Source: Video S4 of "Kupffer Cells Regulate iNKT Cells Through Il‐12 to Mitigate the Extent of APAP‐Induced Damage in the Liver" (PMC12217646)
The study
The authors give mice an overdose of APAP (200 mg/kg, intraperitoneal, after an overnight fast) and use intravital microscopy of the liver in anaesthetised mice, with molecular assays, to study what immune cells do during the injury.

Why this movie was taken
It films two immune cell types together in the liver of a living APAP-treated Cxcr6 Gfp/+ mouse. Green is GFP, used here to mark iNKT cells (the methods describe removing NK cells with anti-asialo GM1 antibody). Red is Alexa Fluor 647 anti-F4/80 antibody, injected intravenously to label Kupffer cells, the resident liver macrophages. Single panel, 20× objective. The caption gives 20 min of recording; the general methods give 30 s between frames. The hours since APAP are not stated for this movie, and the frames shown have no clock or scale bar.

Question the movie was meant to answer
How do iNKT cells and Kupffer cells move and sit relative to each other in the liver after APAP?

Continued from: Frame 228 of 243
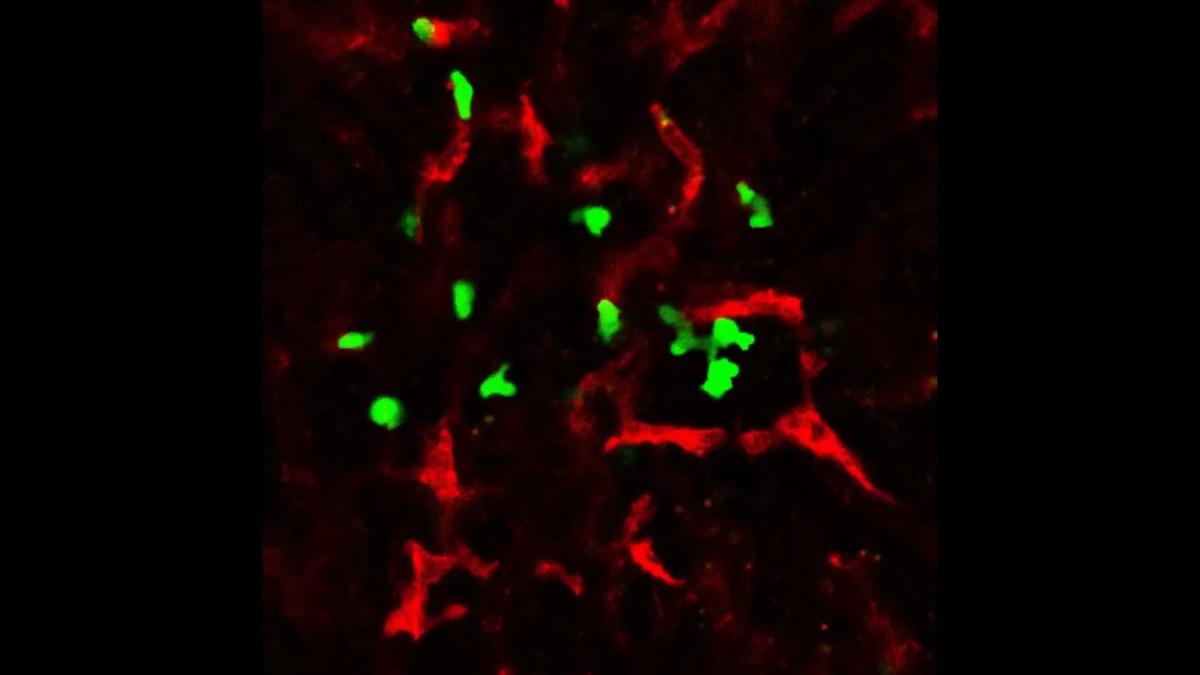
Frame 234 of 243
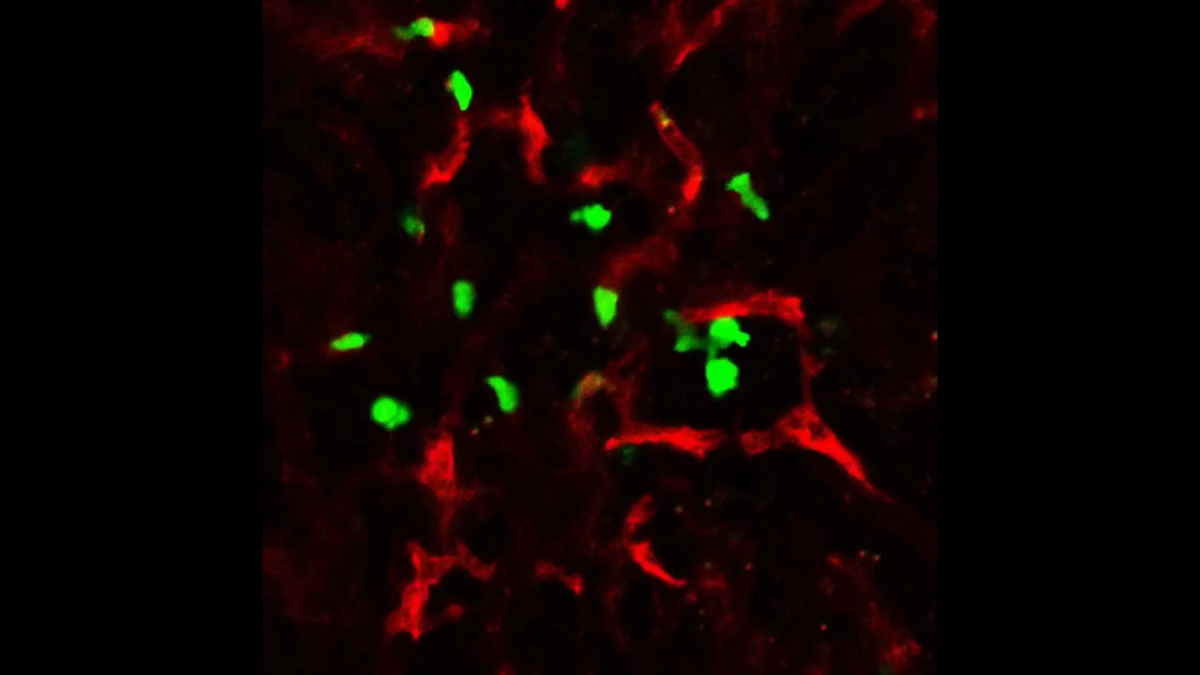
The iNKT cells are again withdrawing some protrusions while starting others. Left of the loose group, the newly raised spike collapses first, leaving a bean-shaped body that then swings round and lengthens on the spot, so that spike was another brief probe. In the group, the lower bright cell draws in its lobes and becomes compact, while a thin, faint link to the upper cell remains, probably through cortical contraction. The rounded cell farther left ends by budding a lobe toward the nearby Kupffer cell, so its rounding was only a pause. The cell below the faint rounded Kupffer cell moves most of the way back to where it had been, so its trip was an excursion.

Over a curved Kupffer branch between the loose group and the ragged central macrophage, faint GFP gradually strengthens and shifts along the branch. This is probably an iNKT cell entering focus there, perhaps the lost crawler, though macrophage uptake of GFP material or autofluorescence is possible.

The uppermost iNKT cell stretches away from its Kupffer partner while still touching it. On the curved macrophage, the two iNKT cells stay near opposite ends. Kupffer bodies hold position.

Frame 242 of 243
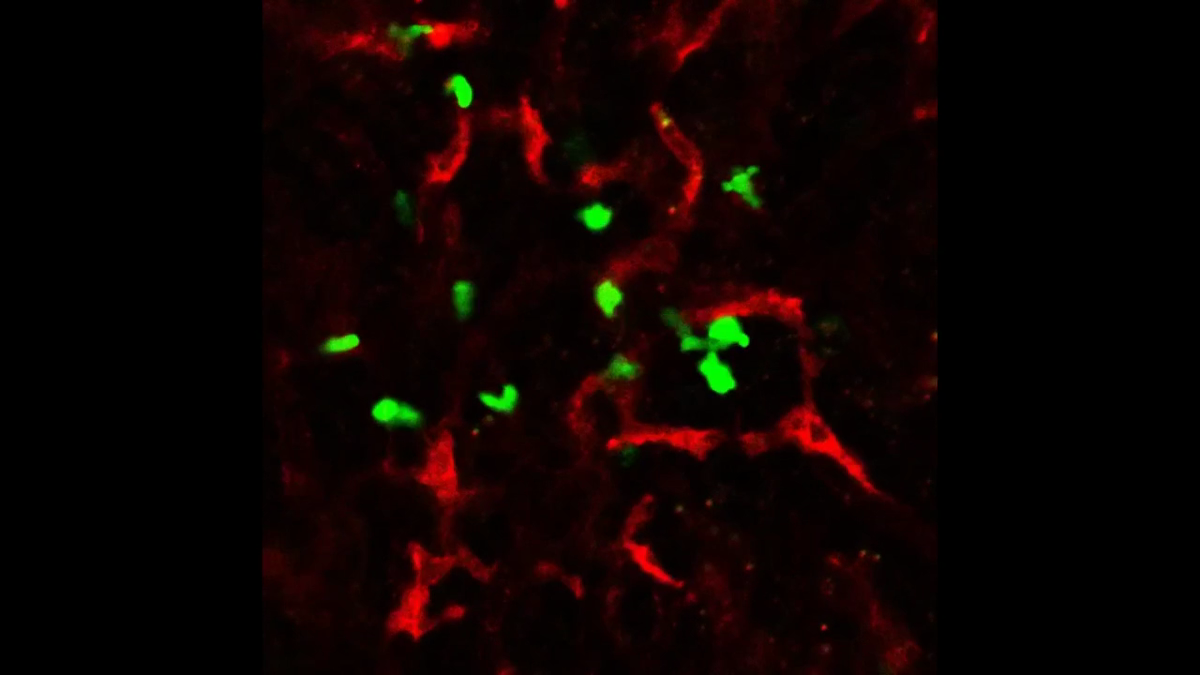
An iNKT cell is crawling off the curved Kupffer branch left of the loose group. The faint GFP over the branch first gathers, then slides about a body length toward the group, leaving the branch without obvious GFP. Such coherent movement favours a migrating cell over the uptake or autofluorescence I raised earlier; whether it is the lost crawler remains unknown.

Elsewhere, iNKT cells mainly remodel in place, probably through shifting actin assembly and contraction. Left of the group, the bean curls into a crescent, then a V, while the cell above the group sprouts several short prongs. The rounded cell farther left lengthens its lobe toward the nearby Kupffer cell without clear contact. The bright pair stays linked as the lower cell elongates.

The uppermost iNKT cell keeps pulling away from its Kupffer partner: it spreads a dim lobe on the far side and ends joined to the macrophage only by a thin strip. Kupffer bodies stay put. The recording thus shows probing, slowly moving iNKT cells among stationary macrophages, with both lingering and passing associations. With no untreated animal in this recording, these cannot be attributed to APAP from it alone.

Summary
In APAP-treated liver, resident Kupffer cells form a largely fixed network, while iNKT cells probe and crawl among them. The notes follow the whole recording, which opens at frame 120 after a title card. Times assume its 62 images evenly span the stated 20 minutes, about 20 s apart; at the general 30 s interval they would be half as long again.

At the start, about a dozen GFP-bright cells, presumably mostly iNKT, lie among branched Kupffer cells, some overlapping them. Most then change shape repeatedly with little net travel, probably through alternating actin protrusion and actomyosin retraction. One dim cell is the exception, crawling about 0.8 body lengths a minute for the first five minutes before it fades. In the loose group, a bright pair bridges within the first 1.5 min, parts at about 4.5 min, rejoins at 8 min, parts at 10 min, and joins a four-cell chain at 14 min. The link then thins almost to a gap near 16 min, but the pair is linked at the end. Along the curved macrophage, one iNKT cell moves down between about 2 and 12 min, meets the cell at the lower tip near 10 min, then reverses and passes the upper end by about 18 min. Kupffer bodies hold position throughout. Some fade steadily while others recover or sharpen, so focal drift fits better than bleaching alone.

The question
The movie answers partly. iNKT cells are the mobile partners: they linger beside, slide along, leave and rejoin Kupffer cells that stay in place. Frames 120, 146, 184, 210 and 242 show this best at the curved macrophage, and the uppermost iNKT cell repeatedly changes its overlap (frames 136, 170, 188, 242).

Lingering is clearest early, beside the broad, ragged macrophage (frames 120 to 160), but even there the iNKT cell edges about a body length along the flank in the first 8 min. That macrophage is nearly lost by frame 184, so I cannot confirm that the association persisted. Other iNKT cells barely travel with no labelled Kupffer cell beside them, so Kupffer contact alone does not explain slow travel.

In the paper's untreated movie, tracked iNKT cells typically shift about one cell length in a minute; seven well-isolated cells here shift less than a fifth. This fits slower travel after APAP, but the untreated movie has no Kupffer label and uses a different field size and frame rate. Overlap in one plane does not prove contact or signalling. Vessels are unlabelled, and in the paper's vessel-labelled APAP movie many iNKT cells gather where the vessel stain is missing, so some cells here may lie outside sinusoids.

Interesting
1. Neighbouring iNKT cells repeatedly touch and part while staying grouped (frames 146, 184, 210, 242). They could share a local cue, such as damaged tissue or CXCL16, or simply a confined space. I am confident in the repeated apposition, not in its cause. Mark dead hepatocytes and vessels, block CXCL16, and compare clustering with randomised positions.

2. Several iNKT cells go along one macrophage and come back. The one on the curved macrophage does so once (frames 120, 196, 242), and the one on the left-hand macrophage makes two half-length trips inward and back (frames 120, 144, 170, 202, 228). This could be local scanning of one surface or reversal within a sinusoid. The reversals are fairly certain, since a still neighbour moves under a tenth of a cell length; scanning is a guess. Use 3D imaging with an endothelial label, CD1d blockade and Kupffer depletion.

3. One oval GFP-bright cell, left of centre with no labelled macrophage beside it, scarcely moves or changes shape, though it dims by frame 242. By contrast, a rounded cell below it also stays put yet repeatedly extends and withdraws a lobe on one side, every 4 to 6 min. The oval cell could be antigen-arrested, firmly adherent, dying, or another CXCR6-expressing cell. The stillness is clear; its identity is not. Add CD1d-tetramer staining, a calcium reporter and a death dye.

